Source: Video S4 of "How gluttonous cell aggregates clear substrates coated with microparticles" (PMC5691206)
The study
The authors place three-dimensional aggregates of Ecad-GFP cells (mouse sarcoma S180 cells stably expressing E-cadherin-GFP) on fibronectin-coated glass and film how they interact with the substrate. In most experiments the glass is also covered with polystyrene or silica microparticles.

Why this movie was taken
It is a companion to the microparticle experiments, concerning cell debris on the substrate instead of added particles. The paper gives no separate conditions for it; the cell line, the fibronectin coating and the absence of added particles are inferred from the general methods and caption. It is a single grey-scale panel, apparently transmitted bright field, with no fluorescence shown. The methods state a ×10 objective and one frame every 10 min; the printed clock, read as hours:minutes, runs from 00:00 to 45:30 over 274 frames, which fits that interval. Scale bar 200 µm. The paper does not identify the individual objects around the aggregate.

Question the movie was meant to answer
How do the aggregate, its edge and the material on the surrounding substrate change over time, if at all?

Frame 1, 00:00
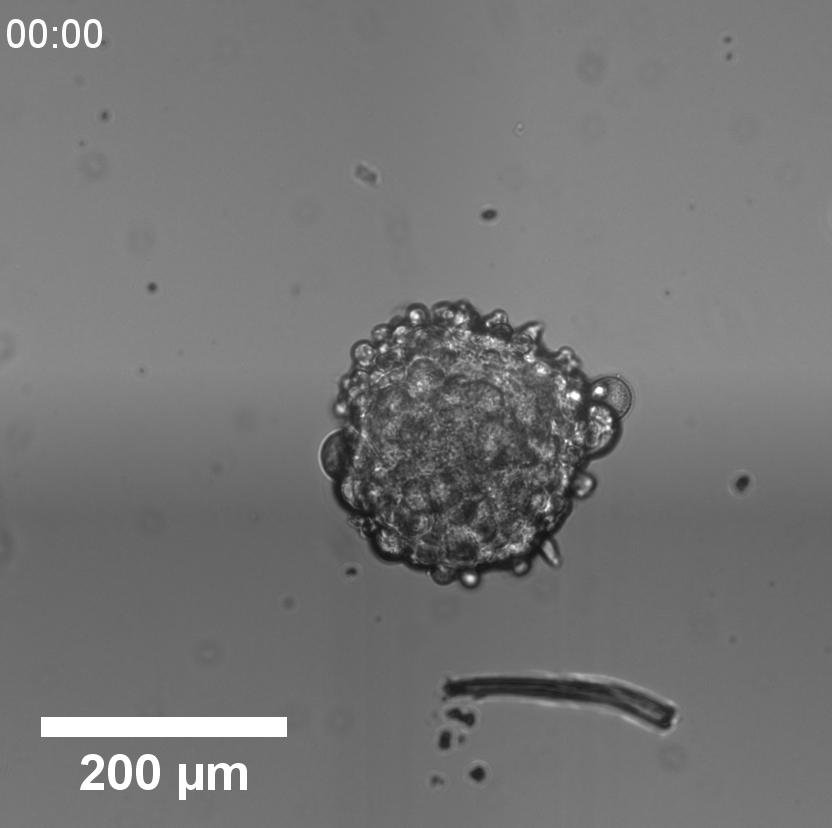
The aggregate is a ball of S180 sarcoma cells held together by E-cadherin-GFP, whose extracellular domains bind between neighbours and, through catenins, couple to each cell's actin cortex. That cohesion, with cortical contractility, gives such tissue an effective surface tension that rounds it up. The fibronectin on the glass offers the competing adhesion: cells that engage it through integrins can extend lamellipodia, pull on the substrate and draw the aggregate out into a spreading monolayer, as is known for similar aggregates. The experiment asks what happens when such an edge meets loose material, here probably cell debris, which cells might push aside, carry, or bind and engulf.

At this moment cohesion dominates. The aggregate is compact and nearly circular, about 200 µm across, and no thin film of cells surrounds it. Its rim is studded with rounded cells, some perhaps loosely attached or dying, and a few larger, smooth, clear swellings that may be blebs from damaged cells. One or two pointed projections could be early protrusions, but a single frame cannot show that. The surrounding glass still carries scattered dark particles and a long fibre-like object of unknown origin, all lying clear of the aggregate and available as markers of any later contact or clearance.

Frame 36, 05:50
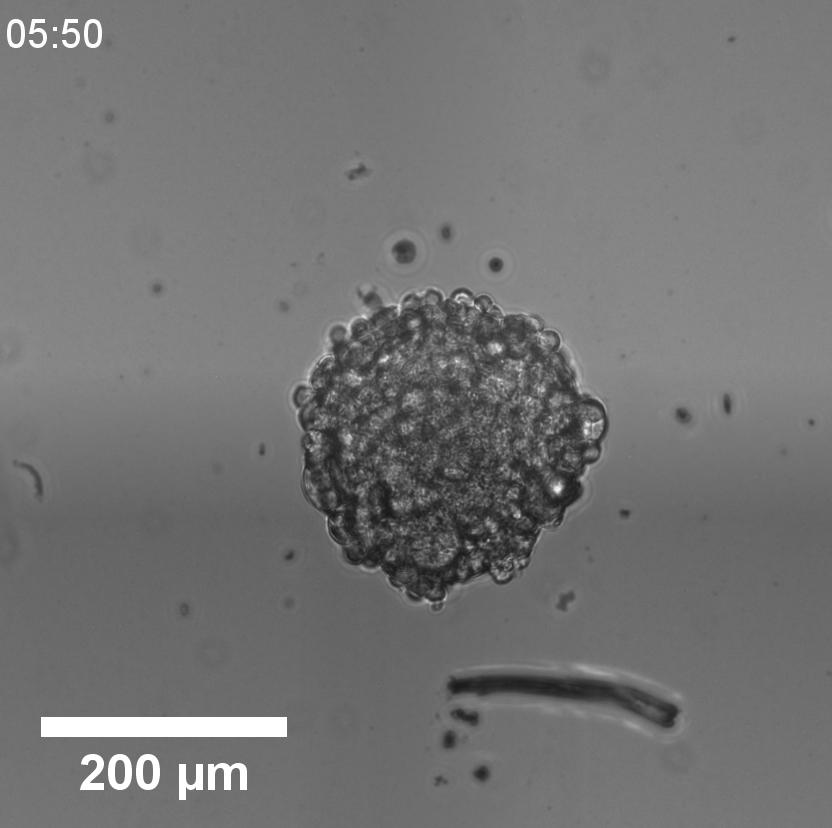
The aggregate has broadened without starting a visible monolayer: once the first hours have settled, its outline grows from about 215 to about 230–235 µm across while staying nearly circular and bounded by rounded cells. E-cadherin cohesion and cortical tension therefore still hold the edge together. The widening probably reflects settling and early integrin adhesion to fibronectin flattening the base, perhaps with some division or cell swelling; a focus change in the first frames may hide or exaggerate part of it, and one plane cannot give the volume.

The pointed projections are gone within an hour or two, so they were not the start of sustained spreading. The large clear swelling on the right protrudes most during roughly the first hour, then lies closer to the rim, perhaps drawn in or overtaken by the growing edge.

Some debris shifts tens of micrometres, including a particle that approaches the upper rim mainly between one and three hours, whereas the fibre shifts only a few micrometres. With no cell contact visible, medium flow is the likelier explanation, though very thin protrusions could escape detection here. Uptake is not shown.

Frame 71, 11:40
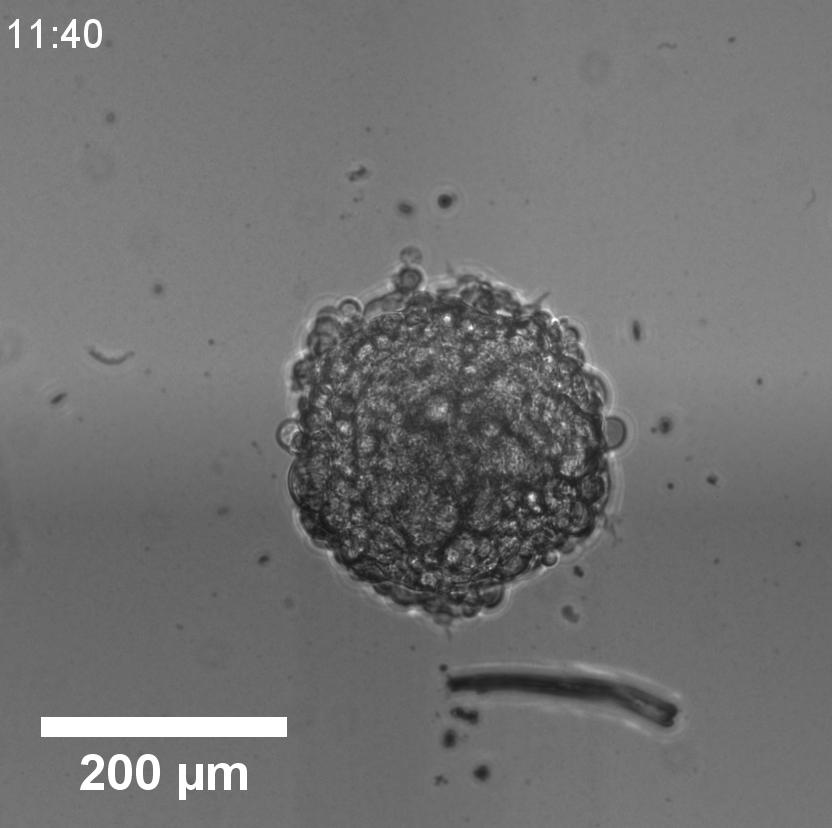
The aggregate is still cohesion-dominated but begins to test its surroundings. It widens by about 12%, to roughly 260 µm, and the knobbly rim becomes smoother as many rounded edge cells settle into a tighter contour. That fits E-cadherin contacts and cortical tension compacting the surface, though cells could also be flattening below the focal plane. From about ten hours thin pointed extensions stand out on the upper rim, and by 11:40 one also points from the pole facing the fibre; they are probably exploratory protrusions or clinging fragments, and no monolayer follows.

The clear swelling seen earlier subsides into the edge, and pale spherical ones later bulge from both flanks, suggesting that some rim cells bleb or swell.

One dark object near the upper rim, earlier counted as debris, is probably a dying cell: it becomes lobed, as in apoptotic fragmentation, then pale. By 11:40 a rounded rim cell reaches it.

Other particles and a curved filament travel up to about 100 µm or slightly more without visible contact, some inward and some away, while the large fibre stays put. This favours fluid drift over cell pulling; no uptake is visible.

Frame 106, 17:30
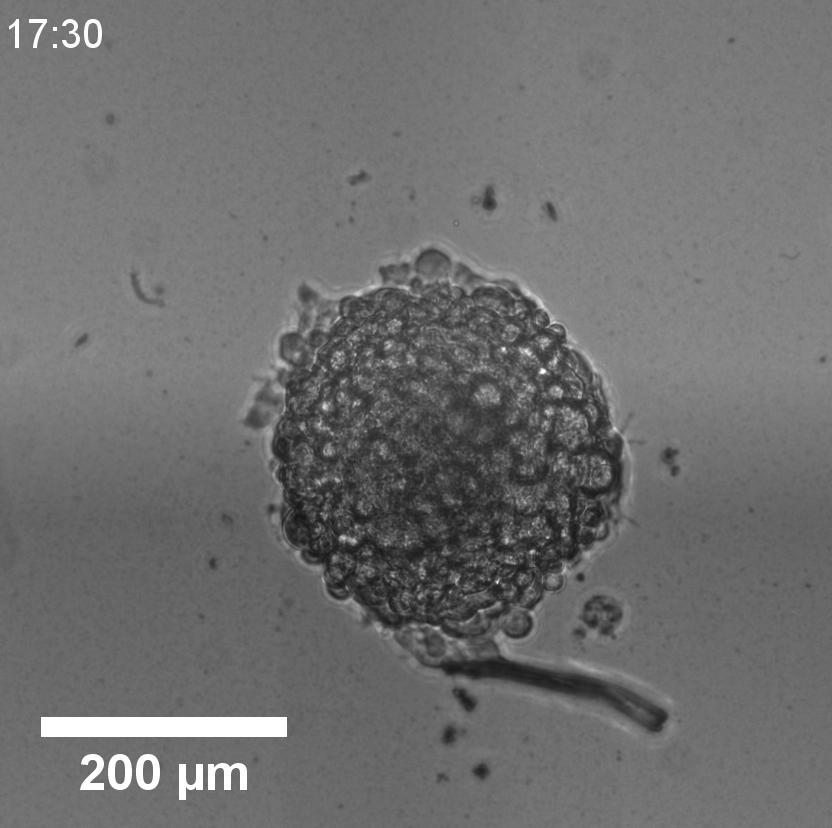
The aggregate has begun local attachment and spreading, and its cells now pull on an outside object. The pointed extension facing the fibre broadens and lengthens, and at about 13:30–13:40 a thin process from its tip touches the fibre's near end; several pale, flatter cells then widen the contact into a bridge. The fibre had shifted only a few micrometres in over thirteen hours. Within 10–20 minutes of contact its near end begins to lift, moving roughly 10–15 µm toward the aggregate by 17:30 while the whole fibre tilts. Particles just beyond it barely shift, except one at its end that swings toward the bridge. That timing favours actomyosin traction through adhesions to the fibre, perhaps to adsorbed fibronectin, over drift.

Similar pale cells reach out from the upper-left flank, probably gripping the glass below the focal plane. Elsewhere E-cadherin cohesion keeps the rim rounded, as the body widens by about 8%. On the right flank, clear swellings balloon and then collapse into ragged fragments at about 13:00, as if blebbing cells had burst.

From about 15:00 a lobed body lies beside the lower-right rim, probably a dying cell or settled clump. No uptake is visible.

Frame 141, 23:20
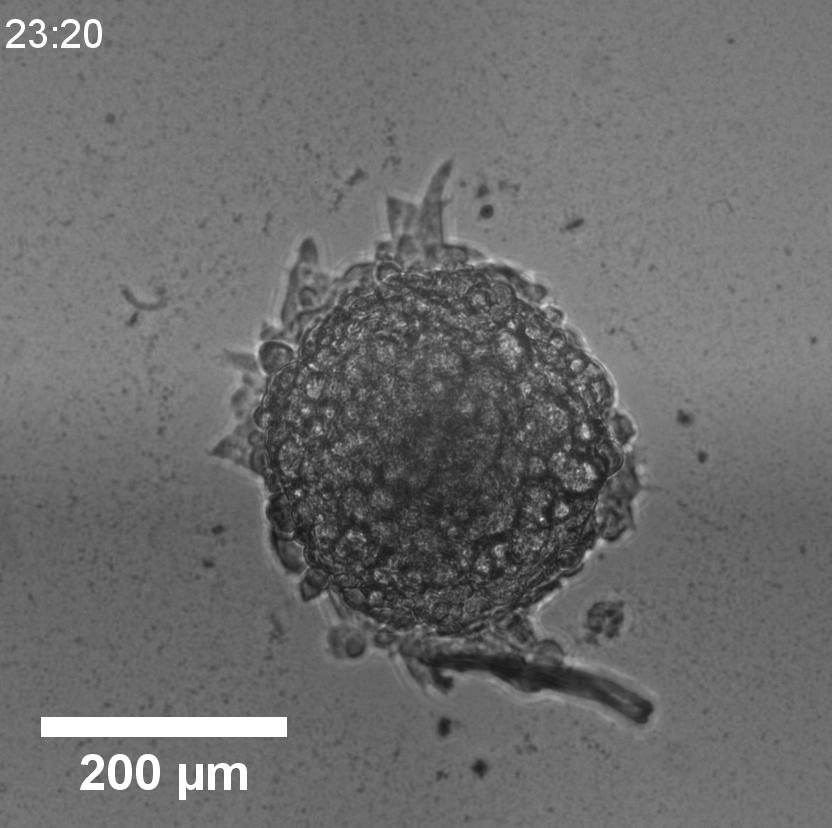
The aggregate is shifting from local attachment to active spreading, but as separate cell fingers rather than a continuous sheet. At the upper pole, where a rounded cell sat, cells become pointed within about an hour and a half, then fork and lengthen, reaching about 80 µm beyond the body by 23:20. Such tapering shapes suggest actin-driven protrusion anchored by integrins on fibronectin, with E-cadherin probably still tethering their bases. The body also keeps widening, by about 7–9%, yet its edge stays compact, so cohesion still holds most cells back.

On the upper-left flank, one outlying cell advances, rounds up on a thin stalk from about 20:00 to 22:10, then elongates again: lost grip or mitotic rounding could explain this. It looks briefly two-lobed at 21:50, but only one cell follows, so no division is established. The left flank sprouts points and the right gains flatter cells.

Cells also extend along the fibre, which slides another 10–15 µm (about 2 µm per hour), consistent with continued traction. From about 21:20 a nearby debris particle moves up against these cells and the fibre, suggesting capture. Fine specks become more visible beyond the aggregate, from settling or focus; uptake remains unproven.

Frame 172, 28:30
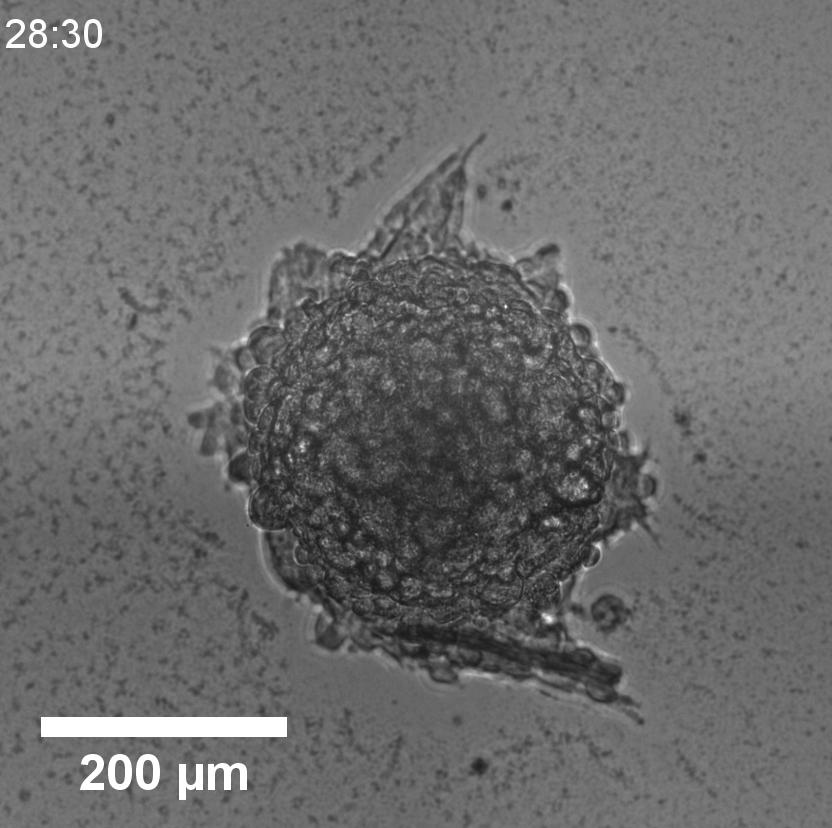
The aggregate's protrusions now act as cohesive groups and visibly gather debris. Beside the fibre's near end, a tapering cell finger grows toward a particle; at about 24:40 the particle jumps some 15 µm onto the fingertip. The finger then draws back about 30 µm with it, and by 27:00 both merge with the edge, while a neighbouring particle stays put. This is contact, attachment and retraction, which drift cannot explain. A second particle shifts about 30 µm onto the tip of the advancing upper-right cells between 27:20 and 27:40. Engulfment remains unproven.

At the upper pole, the forked fingers merge into a multicellular wedge ending in a thin process, now about 90–100 µm beyond the body; E-cadherin probably keeps the followers attached while leading cells grip fibronectin. The upper-left finger broadens and shortens, and the body widens about 6%.

Cells spread along the fibre and past its far end as it slides roughly 35 µm inward, about 7 µm per hour against 2 before, so actomyosin traction seems to have strengthened.

A speck-poor margin about 25–30 µm wide appears around the aggregate as specks elsewhere coarsen. Cells may have swept it clear, though focus and the optical halo may exaggerate it.

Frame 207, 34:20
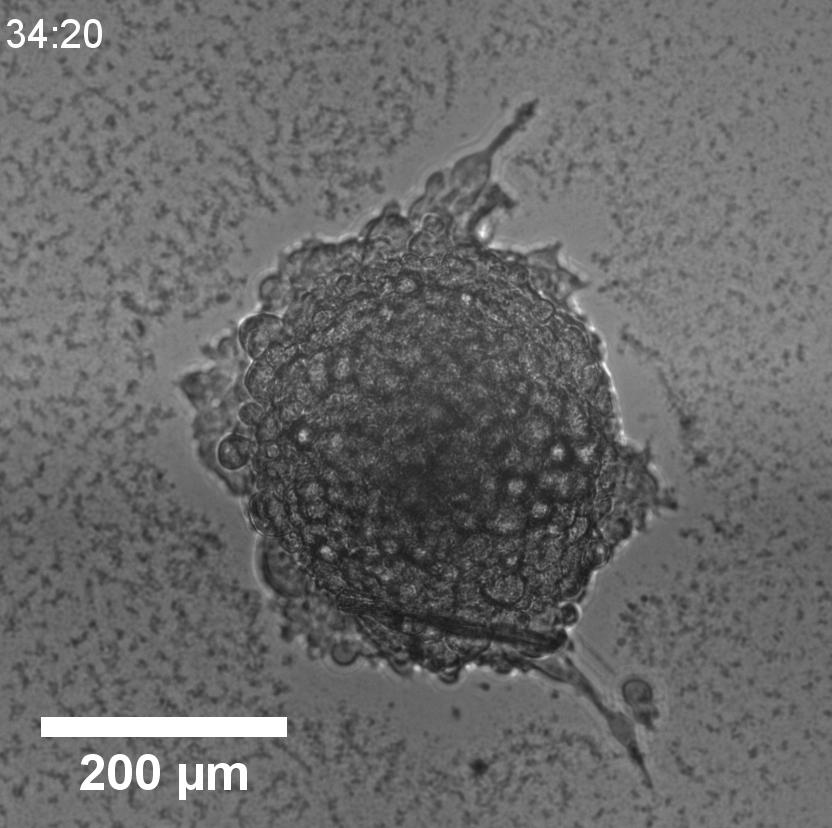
The aggregate is pulling the fibre into itself while cells push outward and collect more material. The fibre slides steadily inward, its far end by about 50 µm, and now lies within the aggregate's outline with rounded cells on its outer side. Actomyosin traction along adhesions probably does this, though whether the fibre is enclosed or merely overlapped is unclear.

The lobed body beside the lower-right rim, immobile since about 17 h, touches an edge cell at 31:00, is drawn against the rim within about 20 minutes and blends into it by about 32:20. Rim cells have therefore captured a probable dead cell, though engulfment cannot be told from surface attachment.

Past the fibre's far end, two cells lie side by side from 29:40, by division or a second cell's arrival. One rounds up, then spreads into a long spindle; the other, first held on a stalk, rounds up and loses its link after about 33:20.

At the upper pole the finger lengthens to about 120 µm. A side branch reaches the particles beside it, and by 33:40 they sit on its dark, retracting tip. Rounded cells fill in toward the upper-left finger, and left-flank points merge into a flatter patch. The speck-poor margin becomes clearer rather than much wider.

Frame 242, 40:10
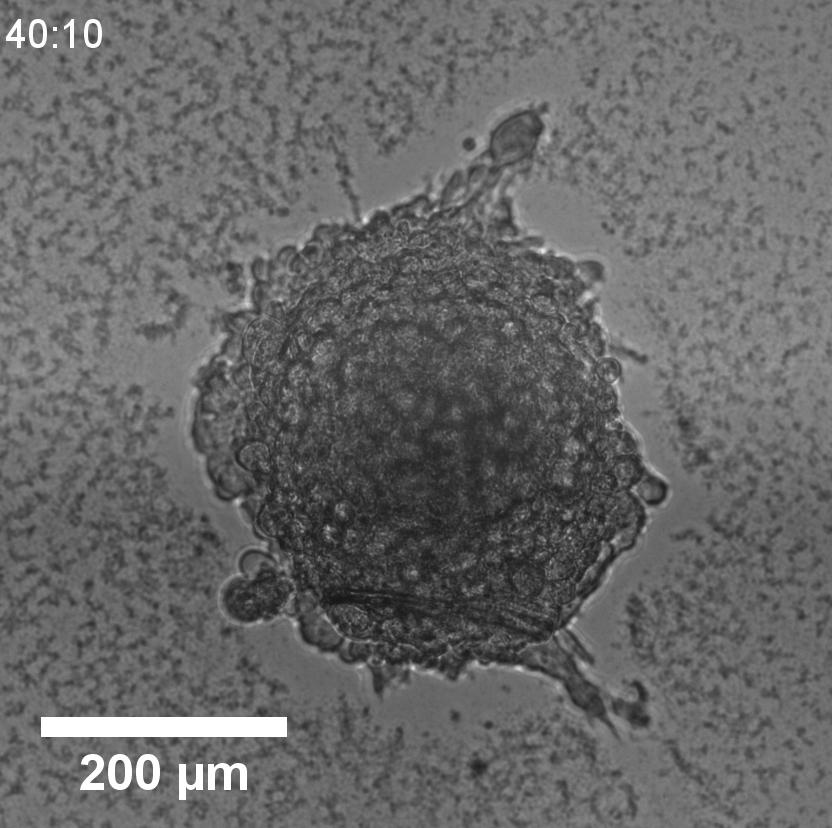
The aggregate is drawing its projections in rather than spreading: the body widens only about 3%, and some edge cells trade points for rounder forms. At the upper pole the thin leading process thickens until a bulky cell occupies its tip at nearly the same distance, so followers may have moved up or the leader contracted. The process beyond the fibre shortens by roughly 45 µm, mainly after 38:00, and the left-flank points become a smooth lobe. Weakening grip against E-cadherin cohesion and cortical tension would explain this.

The fibre moves only about another 10 µm and becomes fainter, as if cells now cover it. The dark-tipped side branch shortens toward the aggregate with its debris. Between 38:10 and 39:10 specks beside the upper rim move inward and line up into a radial string that reaches the edge, as if a fine protrusion were pulling them; uptake remains unproven.

On the upper-left flank a swollen, rounded rim cell breaks up from 37:00. At 37:20 a blebbing body lies about 30 µm outside, probably shed from the rim, and it fragments after 38:10; dying cells thus probably add debris. The body beside the lower process also collapses. A rounded cluster appears at lower left after 39:10, perhaps extruded or newly attached.

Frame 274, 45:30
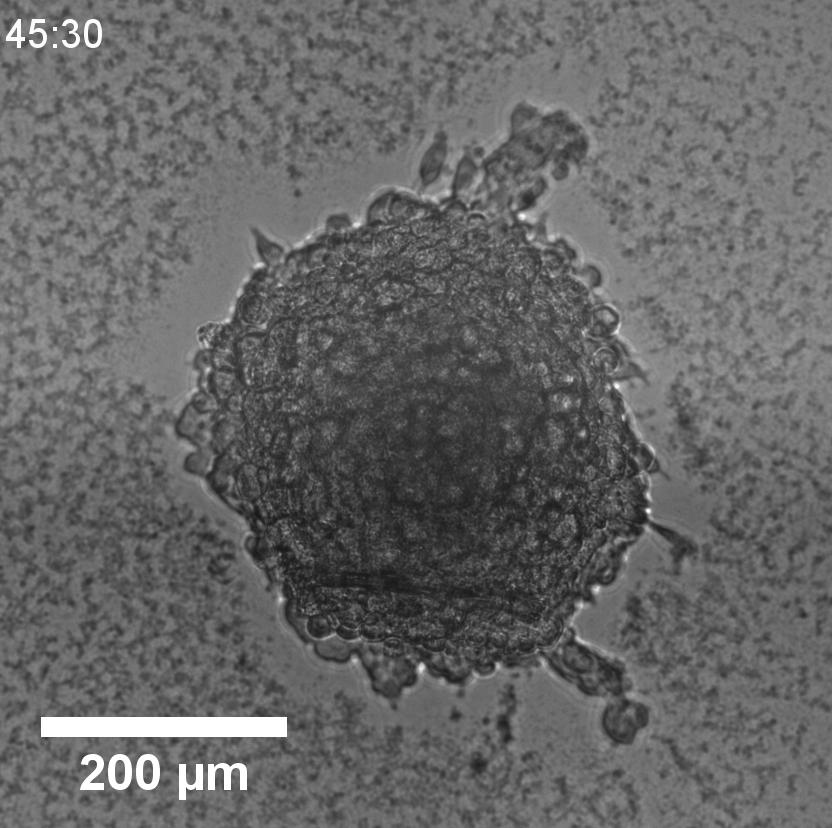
The aggregate ends the movie still held together, its body barely wider (1–2%), while edge cells keep extending and retracting and draw debris in. On the upper-left flank, cells reach into a patch of specks from about 40:30. Nearby specks move inward while those farther out stay still, and by 43:30 the patch has been pulled to the rim in successive bites; the margin there is now about 60 µm wide, with one new pointed cell. Beside the lower process a second patch goes the same way: between about 43:20 and 44:00 its specks gather into a bundle that reaches the lower rim, leaving bare glass and a thin strand. This is strong evidence for active clearance, probably by integrin-bound material carried on retracting protrusions. The string at the upper rim is also largely lost. Engulfment remains unproven.

At the upper pole, the single bulky tip becomes a lumpy multicellular mass, and spindle cells emerge beside it from about 42:00. One now looks almost separate, suggesting weakened E-cadherin contact, though a thin link could be hidden.

The process beyond the fibre thickens and ends in a rounded cell, while the right flank sends a thin process to a debris clump. The fibre moves only about 10 µm further. The lower-left cluster rounds up and seems to rejoin the rim; a small dark body separates and is gone by about 43:30.

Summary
S180 cells balance two adhesions: E-cadherin contacts and cortical tension hold the aggregate round, while integrin grip on fibronectin should let edge cells reach out and pull. Cohesion dominates until about 12 h, with a rounded rim and no monolayer. A cell process touches a nearby fibre at about 13:30–13:40, and the fibre begins to move almost at once. It slides at about 2 µm per hour, then about 7 µm per hour between 23 and 34 h, and lies within the outline by 34:20, more than 100 µm from its start, probably through actomyosin traction. From about 18 h cells also extend as fingers that branch, merge and partly retract, and several carry debris back. The body grows steadily from about 220 to about 358 µm across, slowing after about 34 h. Growth, flattening or both could explain this.

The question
The aggregate enlarges but stays cohesive. Its edge changes from rounded cells (00:00, 11:40) to fingers (23:20, 34:20), then to a mixture of lobes, clusters and spindle cells (45:30). In the paper's three particle movies, a continuous sheet of cells surrounds the aggregate within about 4–8 h and gathers particles at its front; here no sheet forms in 45 h, yet single fingers still collect material. Nearby material is pulled in: the fibre (from 13:40), a particle carried on a finger (24:40 to 27:00), a probable dead cell (31:00 to 32:20) and two patches of specks (40:30 to 44:00). A speck-poor margin, on average about 35 µm and up to about 60 µm wide, surrounds the aggregate by the end. Specks near the edge move inward while distant ones stay still, so active gathering is clear; the optical halo and uneven settling may still exaggerate the margin. Bright field cannot distinguish engulfment from surface carrying or burial beneath cells.

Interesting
First, cells move a fibre about 180–190 µm long, far larger than one cell, suggesting coordinated pulling. I am confident that it moves on contact, less so of the mechanism. Inhibiting myosin II or blocking integrins should slow it; confocal imaging would show whether cells enclose it.

Second, fine specks, almost absent until about 17 h, cover about a third of the distant glass by 45:30. When they first appear they are roughly twice as dense near the aggregate as far away, and a rim cell seems to be shed and to fragment at 37–38 h. Both hint that dying cells supply them, but protein precipitate, microbial contamination or a focus gradient remain possible. Cell-free control wells, annexin V or DNA staining and culture tests would separate these.

Third, projected area rises roughly 2.5-fold without a monolayer, and the centre darkens until about 24 h, hinting at greater thickness. Proliferation may feed the aggregate faster than cells leave it. The area increase is clear, volume growth only plausible. Light-sheet volume measurements, EdU labelling and a proliferation inhibitor would test this.

